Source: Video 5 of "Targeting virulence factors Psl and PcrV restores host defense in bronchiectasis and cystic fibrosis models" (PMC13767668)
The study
The authors put Pseudomonas aeruginosa embedded in agarose beads into the lungs of mice to model persistent, biofilm-associated infection, and use intravital microscopy of the living, anaesthetised, ventilated mouse to follow how immune cells behave around the bacteria.

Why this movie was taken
It is one of a series filming alveolar macrophages at set times after bead infection; this one covers 24 to 25 h. The mice are wild type, with no drug or antibody treatment described for this series. Alveolar macrophages (blue) were labelled with the phagocytic dye PKH26, given 5 days before infection. P. aeruginosa beads are green. Neutrophils and monocyte-derived macrophages are not listed as labelled here. The paper does not say what the fainter green structures in the background are. Single panel, spinning-disk confocal, 10x objective; the methods give time-lapse z-stacks 50 µm deep in 5 µm steps. The printed clock (h:min:s) runs from about 0:00:36 to 0:59:04, apparently counted from the start of recording. Scale bar 50 µm.

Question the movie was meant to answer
Where are the alveolar macrophages relative to the bead one day after infection, and how, if at all, do those near it and those farther away move over the hour?

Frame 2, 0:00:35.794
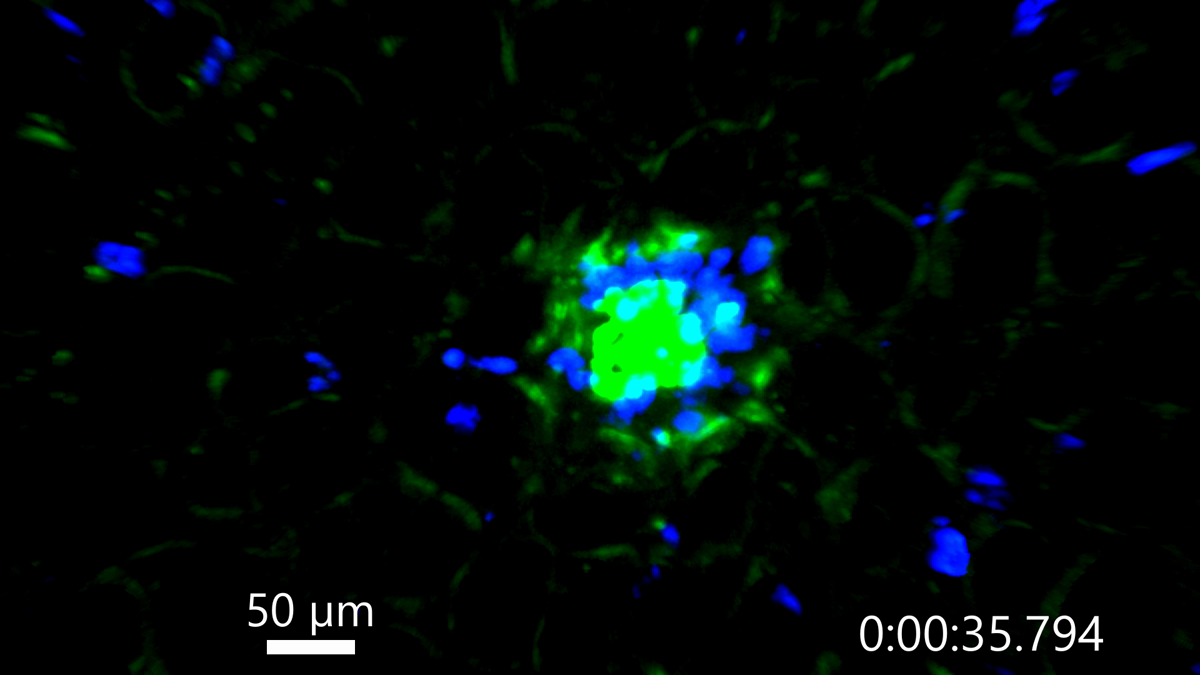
Alveolar macrophages are the resident phagocytes of the air spaces. In a healthy lung they are spread thinly, roughly one or fewer per alveolus, and they clear inhaled particles and microbes by crawling over the epithelium. Here they took up PKH26 five days before infection, so the label mostly marks cells resident before the bacteria arrived, although phagocytes that ate dying labelled cells could also carry it. The agarose holds *P. aeruginosa* in a mass about 60 µm across, far too large for one macrophage to engulf, much as a biofilm would be. The movie asks whether macrophages gather at such a target, and whether near and distant cells still move.

At one day, the macrophages are already strongly concentrated at the bead: a crowded, uneven collar hugs its surface, densest on one flank, while the surrounding tissue holds only scattered single cells and small groups. This probably reflects earlier recruitment, but one frame cannot show how they got there. Macrophage and bacterial signals overlap at the bead's edge, which fits contact or uptake of shed bacteria, though cells lying above or below the bead would look the same. Faint arcs around dark, rounded spaces are probably alveolar walls; brighter patches around the collar could be bacterial material or autofluorescent tissue.

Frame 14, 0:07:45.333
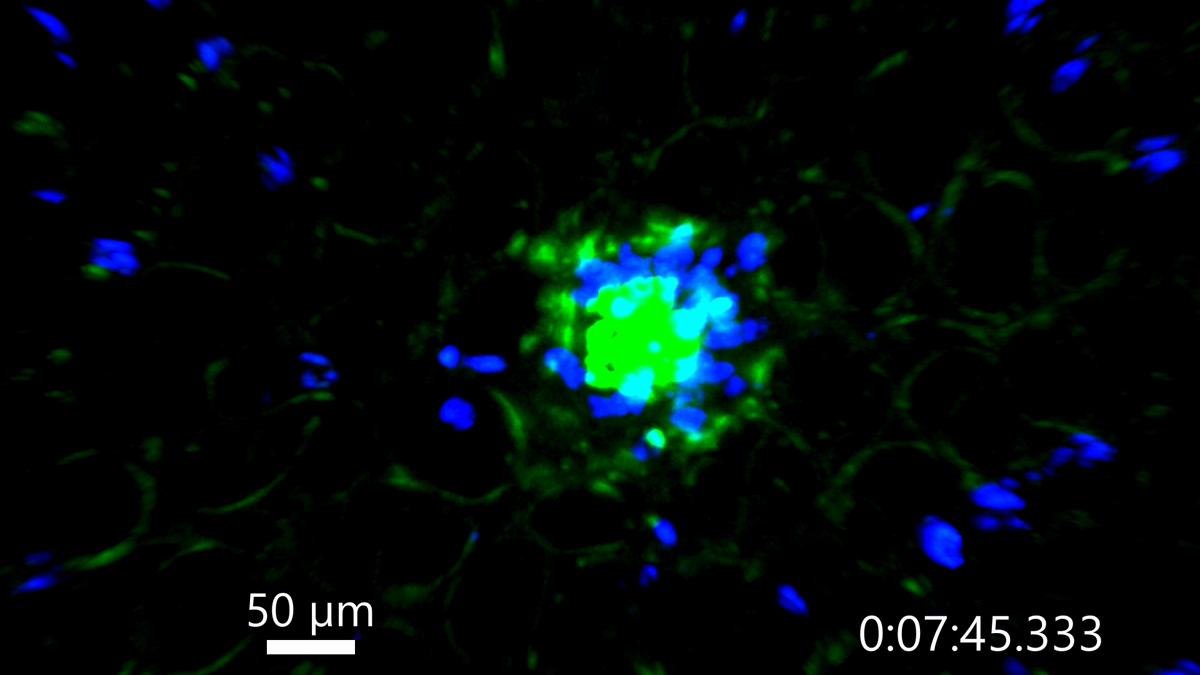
The alveolar macrophages at the bead are holding station. Over about seven minutes the same cells can be recognised in the collar, including the one standing just off its densest flank, and none visibly crawls in or away. The nearest outliers, a pair and a single cell about a bead's width away, do not close in either, so any recruitment is now slow or over, at least on this timescale. Firm adhesion to the bead and its surrounding debris could hold the collar in place, but the movie cannot test that.

Several macrophages do become visible, but they brighten in place. Labelled area far from the bead grows by more than a quarter, and alveolar walls near some of those cells sharpen over the same minutes. Close by, a macrophage beside a small bacterial clump just off the bead appears in a single step between about 0:05 and 0:06, as PKH26 on the neighbouring bead flank expands. Such abrupt, simultaneous appearances fit lung inflation or a small depth shift better than arrival. The wider macrophage-bacteria overlap on the dense flank belongs to the same minutes, so it is not good evidence of new uptake.

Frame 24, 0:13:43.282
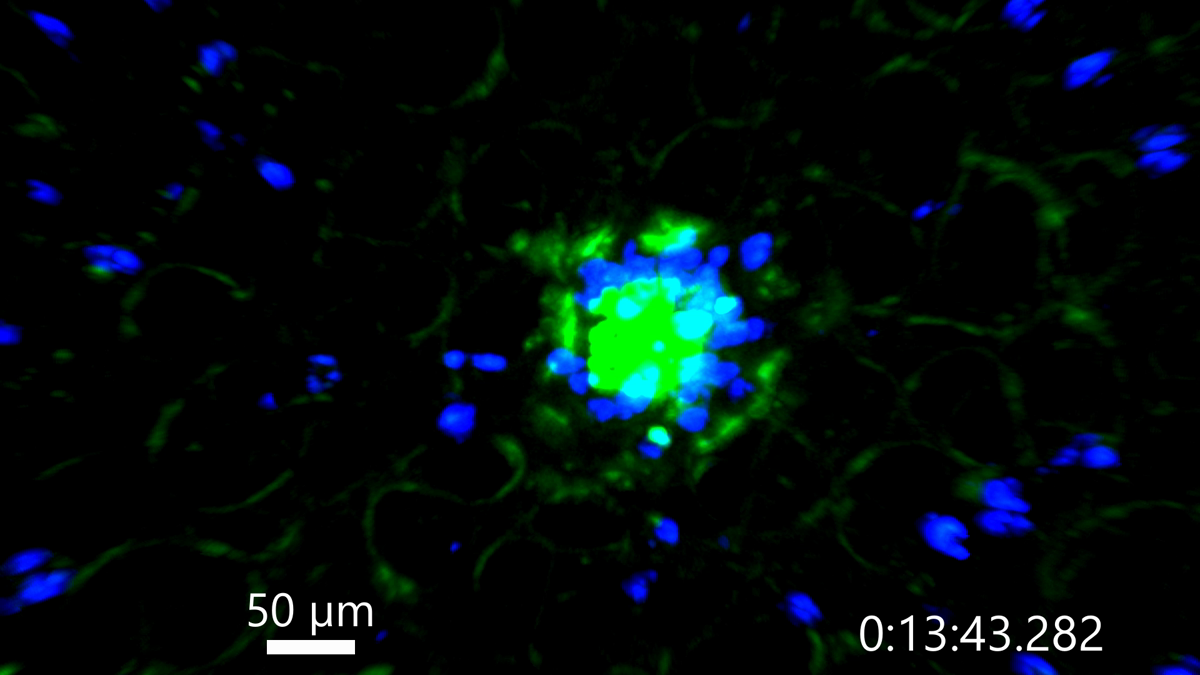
The macrophage collar remains anchored to the bead. After another six minutes its cells keep their places relative to the bead and to one another, and the nearby pair and single cell come no closer. The bead and its surroundings shift together by only a few micrometres, so this is tissue drift, not crawling. Sustained contact with a target too large to engulf could hold these cells in place, but the movie cannot separate adhesion from a loss of motility.

Just off the bead, a compact, roughly cell-sized body beside a macrophage carries both PKH26 and bacterial signal throughout. That persistence fits a phagocyte holding bacteria, though projection through depth could still superimpose the two.

Distant macrophages again brighten or appear in place while alveolar walls near them change outline, which supports changing inflation or depth over recruitment. Some look split and one becomes whole again, more likely breathing motion between slices than division or fragmentation.

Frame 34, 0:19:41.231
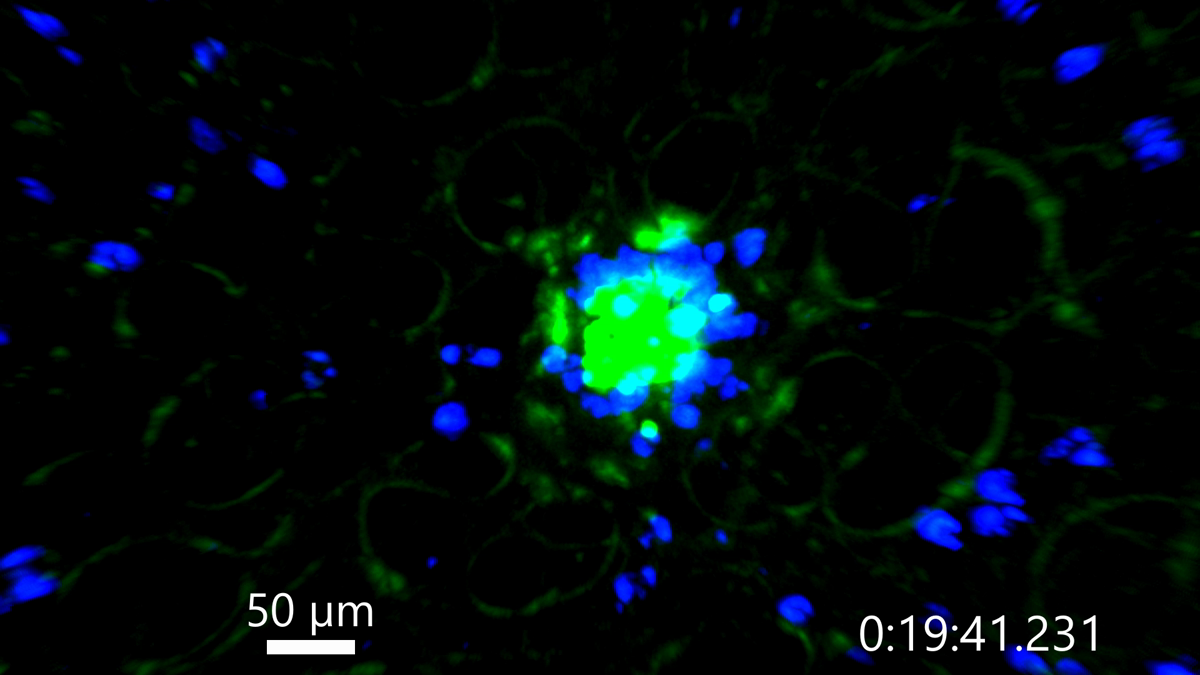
The alveolar macrophages still hold a stable collar. Over these six minutes, the collar, the lone cell off its dense flank, the nearby pair and most recognisable distant cells shift together by only a few micrometres, as tissue drift would produce. None clearly crawls toward the bead, so restraint is not confined to cells touching it: distant macrophages are also largely sessile on this timescale.

The patchy halo beside and below the bead thins, mostly after about 15.5 minutes, while rounded alveolar outlines emerge in the same area. Macrophages would be unlikely to clear bacteria this way without moving; more probably, inflation or depth changed which tissue is sampled. The small PKH26-positive spots appearing there, and the split in a macrophage group below, fit that explanation too.

The double-labelled body persists, but its bacterial signal now sits more clearly as a cap offset from the PKH26 signal. That weakens the case for internalised bacteria, leaving attachment or overlap in depth equally plausible.

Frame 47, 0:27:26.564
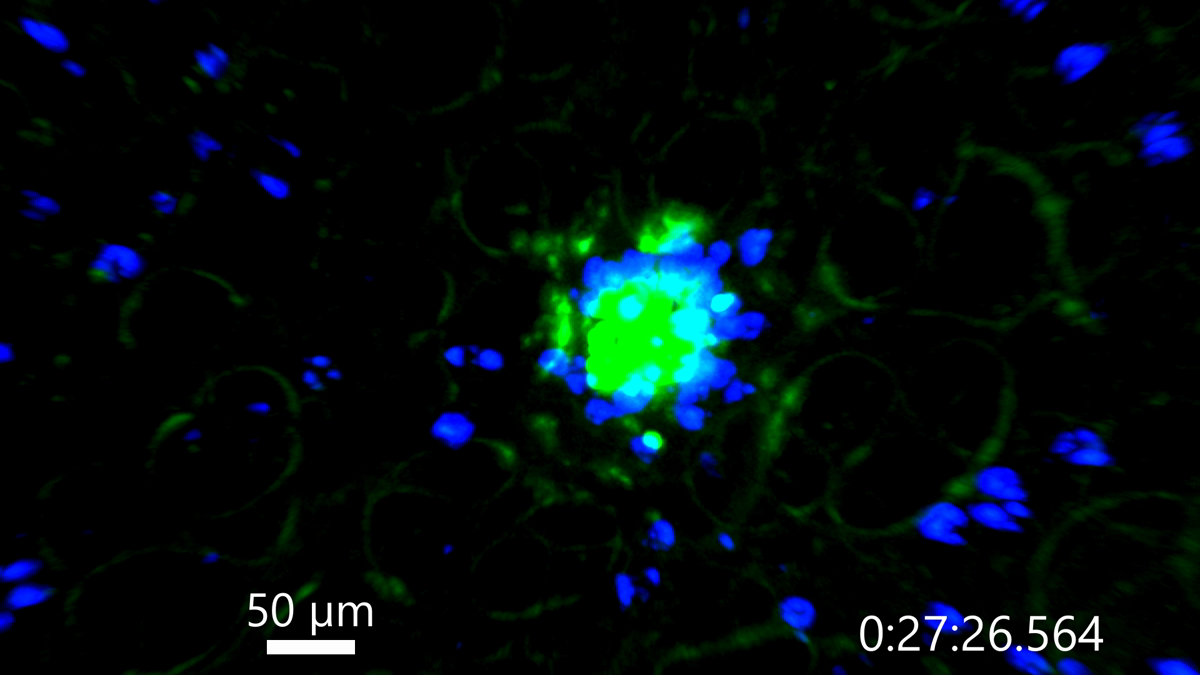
The macrophage collar stays in place for another eight minutes, and nothing visibly joins or leaves it. Relative to the bead, macrophages on the pair's side mostly slide about 3-8 µm the same way, the single cell among them, while those across the bead move about 1-4 µm, mostly the opposite way. An alveolar outline emerges among the sliding cells, so uneven inflation or deformation of the lung fits better than crawling. Cells homing on the bead should converge on it, and these do not.

The double-labelled body changes modestly. Its macrophage signal starts as two lobes with a dark cleft between them and ends as one mass, while the bacterial spot comes only about 1.5 µm nearer the centre of that mass and still overlaps it by roughly two thirds. The lobes could be one macrophage sampled differently, or two bodies in contact; internalisation remains unproven. A faint labelled spot just beyond the collar elongates, its centre ending about 8 µm farther out.

Overlap also grows across the bead. On the crowded flank adjoining the densest one, the macrophages barely change their area; bacterial signal extends into territory they already occupy. Depth, brightness or bacterial spread could each do that.

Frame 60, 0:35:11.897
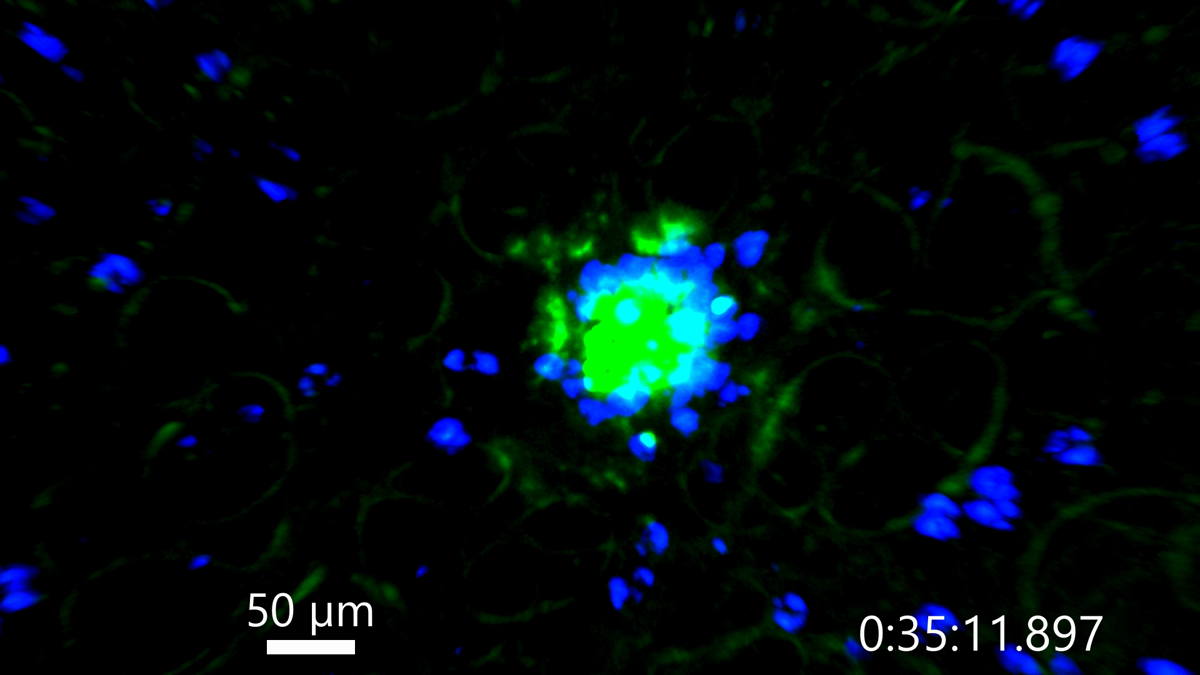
The alveolar macrophages stay committed to the bead, and the hour is now past its midpoint with no clear gain or loss from the collar. This short window is a weak test of crawling, however. In another mouse lung study, most PKH26-labelled macrophages moved at only 0.2-1.0 µm/min (PMC11603200), which would be about 2-8 µm here, no more than the tissue itself moves. Distant macrophages on opposite sides of the bead shift a few micrometres in opposite directions, mostly across the line toward it. That fits slight twisting or shearing of the lung, not chemotaxis.

One collar macrophage does change shape. Over the bead's edge facing the double-labelled body, a rounded PKH26-positive knob gains an arm and becomes an arch around a label-poor gap. That could be a protrusion spreading over the bead, or a cell whose unlabelled nucleus is coming into view. The faint cell just beyond the collar ends another 8 µm farther out and changes outline, perhaps by local crawling, though such a dim cell could be shifting in depth.

The double-labelled body keeps its bacterial signal beside its macrophage neighbour. The bright cap looks smaller at the end, but its size varied beforehand, so this does not show digestion or uptake.

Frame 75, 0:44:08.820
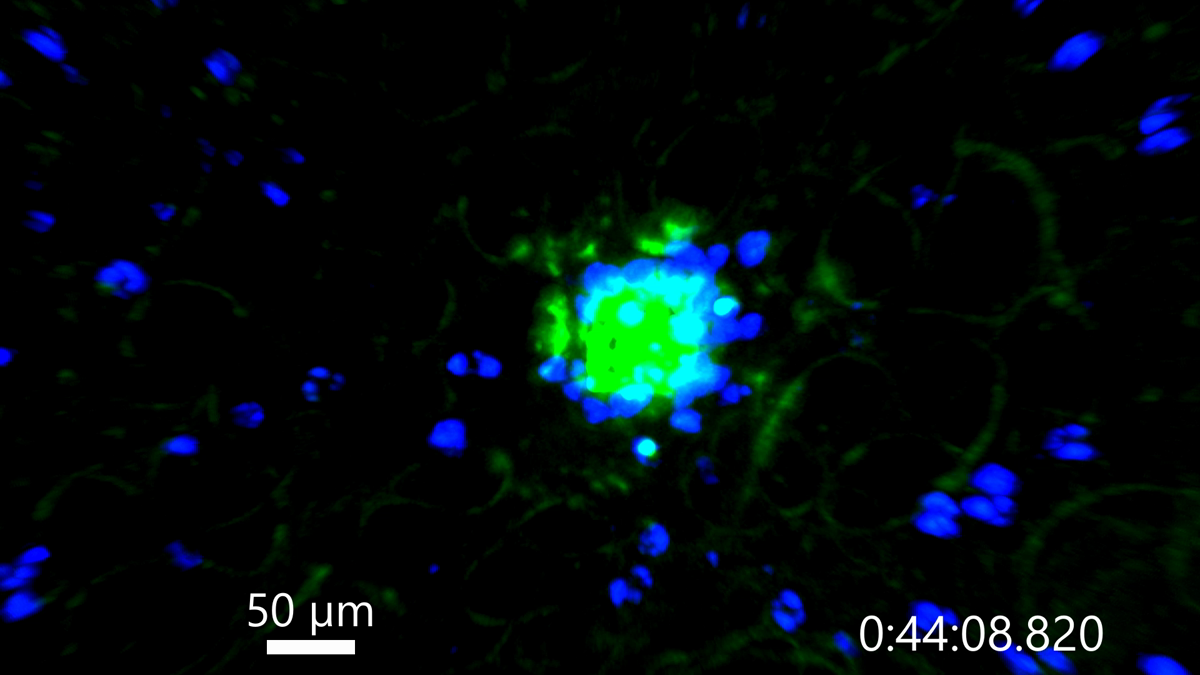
The collar remains a settled macrophage aggregate: over nine more minutes its recognisable members, the nearby pair and the single cell hold their positions around the bead, and the arch on the flank facing the double-labelled body persists. Several distant macrophages on the pair's side enlarge or brighten, and one faint one shifts about 10 µm outward. Others on that side slide only 3-5 µm without a common heading toward the bead, again favouring changing depth and tissue deformation over recruitment.

The double-labelled body changes most informatively. Its bacterial signal goes from an off-centre cap to a compact, round spot over its macrophage neighbour, mostly between about 39 and 41 minutes, then stays there almost fully overlapped. This strengthens the case for a phagocyte drawing in or holding a bacterial clump, although a few micrometres of relative motion in depth could produce the same overlap. Nothing here shows killing.

On the crowded flank adjoining the densest one, overlap jumps between about 36 and 39 minutes because bacterial signal extends under macrophages that keep the same area; on the densest flank it does not grow. The macrophages are therefore not seen spreading here. Bacterial spread, uptake, a brighter bead or a slight shift of the bead against its collar could explain it. The faint cell beyond the collar travels no farther away, weakening the suggestion that it was crawling.

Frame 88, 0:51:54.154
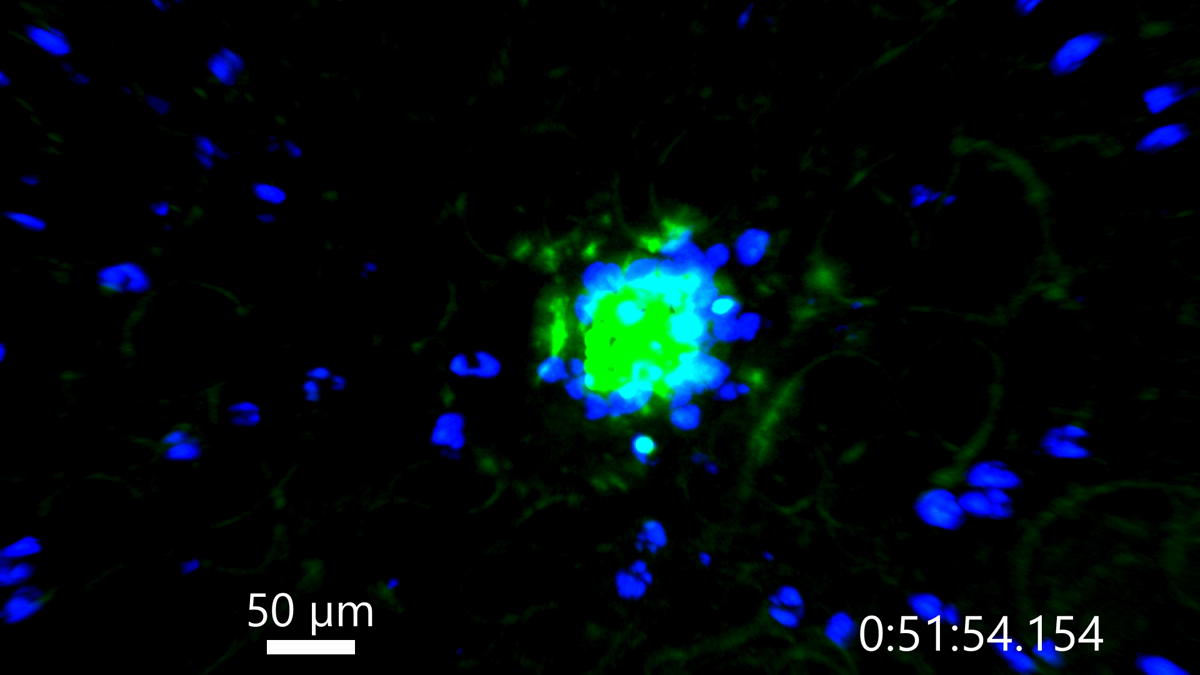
The alveolar macrophages remain a settled aggregate on the bead: over nearly eight more minutes, recognisable collar cells keep their neighbours, and none clearly joins or leaves. Distant cells still lack a shared heading toward the bead. One far out on the pair's side flattens and its centre shifts about 8 µm outward, while most others move only a few micrometres, so tissue deformation or changing depth remains likelier than migration.

Shape changes continue close to the bead. The arch on the flank facing the double-labelled body closes into a small ring with a label-poor centre. The nearby pair draws together, its full length falling from about 31 to 29 µm as its outer end moves bead-ward, and its lobes now form a broad-bridged horseshoe. These could be two macrophages pressing into contact, or one cell whose narrow connection has come into the sampled depth. In both places, a label-poor nucleus could form the gap.

The double-labelled body keeps its compact bacterial spot over its macrophage neighbour, with only brief changes in outline. That persistence modestly favours a bacterial clump held by, or inside, the phagocyte, but shows neither digestion nor killing. Several distant macrophages that looked divided become whole, including one in the large group, as changing depth would also produce.

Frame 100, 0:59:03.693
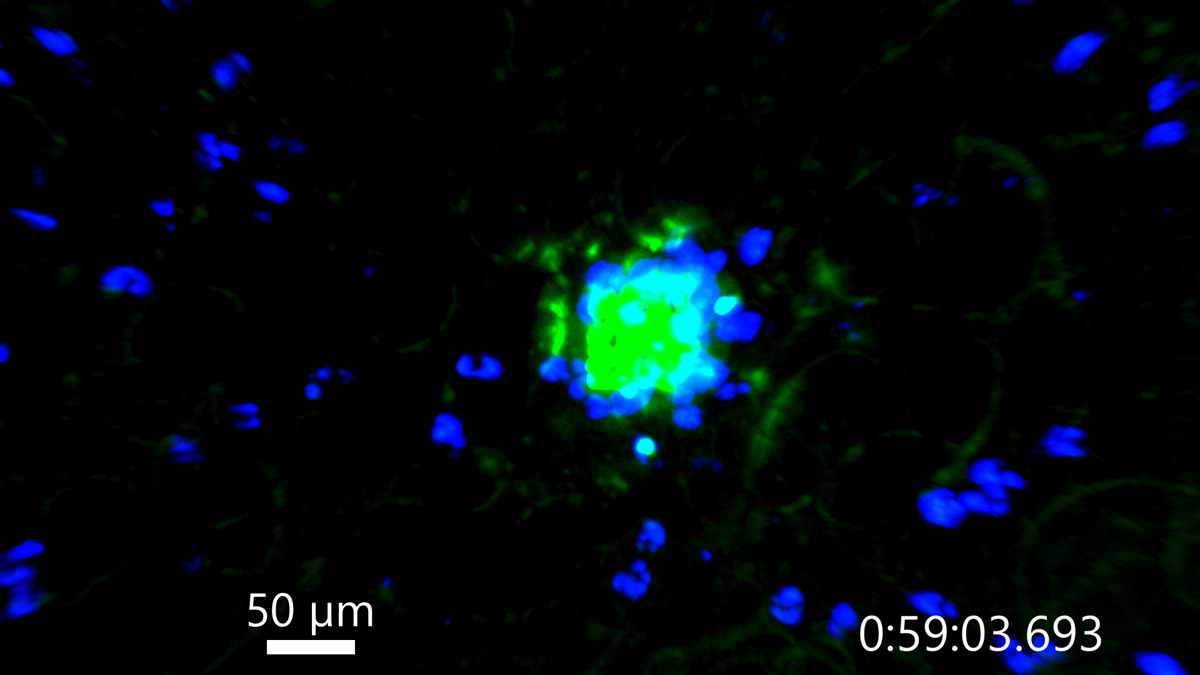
The alveolar macrophages end the hour still gathered around the bead, with no visible joining or leaving in these last seven minutes. The farthest macrophages on the pair's side slide up to about 5 µm bead-ward, while several across the bead move 1-2 µm in the same direction, away from it. That is tissue drift, not homing. On the pair's side, one cluster brightens and fills out in place while a neighbouring faint cell fades and another shrinks, as changing depth would produce.

The double-labelled body keeps its compact bacterial spot, still without signs of digestion. The horseshoe stays joined and shortens to about 27 µm, from 43 µm at the start of the hour; its outer end has come about 10 µm closer to the bead while the single cell beside it has ended about 9 µm farther away. It is the best candidate for real motility outside the collar, though changing depth could contribute.

The collar therefore probably assembled before 24 h. In other studies, labelled lung macrophages mostly crawled at 0.2-1.0 µm/min (PMC11603200) or sat attached to the epithelium (PMC12890529). Here distant cells do not converge, but the slower crawling could hide within about 10 µm of hourly tissue deformation. Whether the collar contains the bacteria, or is merely stalled against them, is not shown.

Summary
Alveolar macrophages are resident phagocytes of the air spaces. Here, PKH26-labelled cells face a bacteria-filled agarose bead too large for one cell to engulf. At 0:00:36 they already form a crowded, uneven collar around it, so assembly probably preceded the recording. Through 0:59:04, recognisable collar cells keep their neighbours and none clearly joins or leaves. About a bead's width away, a single cell ends about 9 µm farther off, while a neighbouring pair shortens from 43 to 27 µm into a horseshoe, its outer end coming about 10 µm nearer. Distant labelled area doubles in the first 20 minutes, then levels off, as cells brighten in place while alveolar outlines appear; inflation or changing depth explains this better than recruitment. The patchy halo thins mainly from about 0:15 to 0:20 with those outlines, so clearance need not explain it. Bacterial signal extends beneath collar macrophages on one crowded flank, notably by 0:27 and 0:39. Beside the collar, bacterial signal on one macrophage becomes a compact spot between about 39 and 41 minutes. Neither change demonstrates uptake or killing.

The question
One day after infection, alveolar macrophages are concentrated around the bead, with others scattered through the surrounding lung. Neither group shows clear net recruitment during the hour: collar cells hold position apart from small shape changes, and distant cells shift with regional twisting and shearing of the lung, without converging. The frames at 0:00:36, 0:13:43, 0:27:27, 0:44:09 and 0:59:04 show this. In the companion movie beginning at 6 h, traced macrophages cover about 40-120 µm toward the bead over roughly two and a half hours, so brisk approach is recognisable when it occurs. The movie answers clearly for position and for the absence of visible net recruitment. It answers only partly for motility: reliably followed distant cells shift about 11 µm in the hour, mostly with the tissue, so crawling near 0.2 µm/min, the slow end of published speeds (PMC11603200), could be hidden. It cannot show when the collar formed, what holds it, or why distant cells do not approach.

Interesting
1. Macrophage-bacteria overlap doubles on one crowded flank while macrophage area there barely changes, so bacterial signal is gaining on the collar rather than the collar spreading over the bead. Bacterial growth, uptake, brightness or a small bead shift could each do this; confidence in the signal change is good, in its cause low. Three-dimensional imaging without saturation and a pH-sensitive bacterial label would help. On another flank, a macrophage knob becomes an arch by 0:35 and a ring by about 0:50; a membrane reporter could separate a protrusion from an unlabelled nucleus.

2. Beside the collar, bacterial signal shifts from a cap to a compact spot over a macrophage and persists to 0:59. This could be a held or engulfed clump; confidence in uptake is moderate to low. High-resolution optical sections, a pH-sensitive bacterial label and a viability reporter would separate attachment, uptake and killing.

3. The collar is lopsided, and a bright strip along its sparse flank persists with little PKH26. It could be shed bacteria that macrophages have not reached, or material covered by unlabelled cells; in the companion neutrophil movie at 24 h, neutrophils pack densely around a bead. The asymmetry is clear, its cause uncertain. Staining for bacteria, alveolar walls, neutrophils and monocyte-derived macrophages across several beads would help.

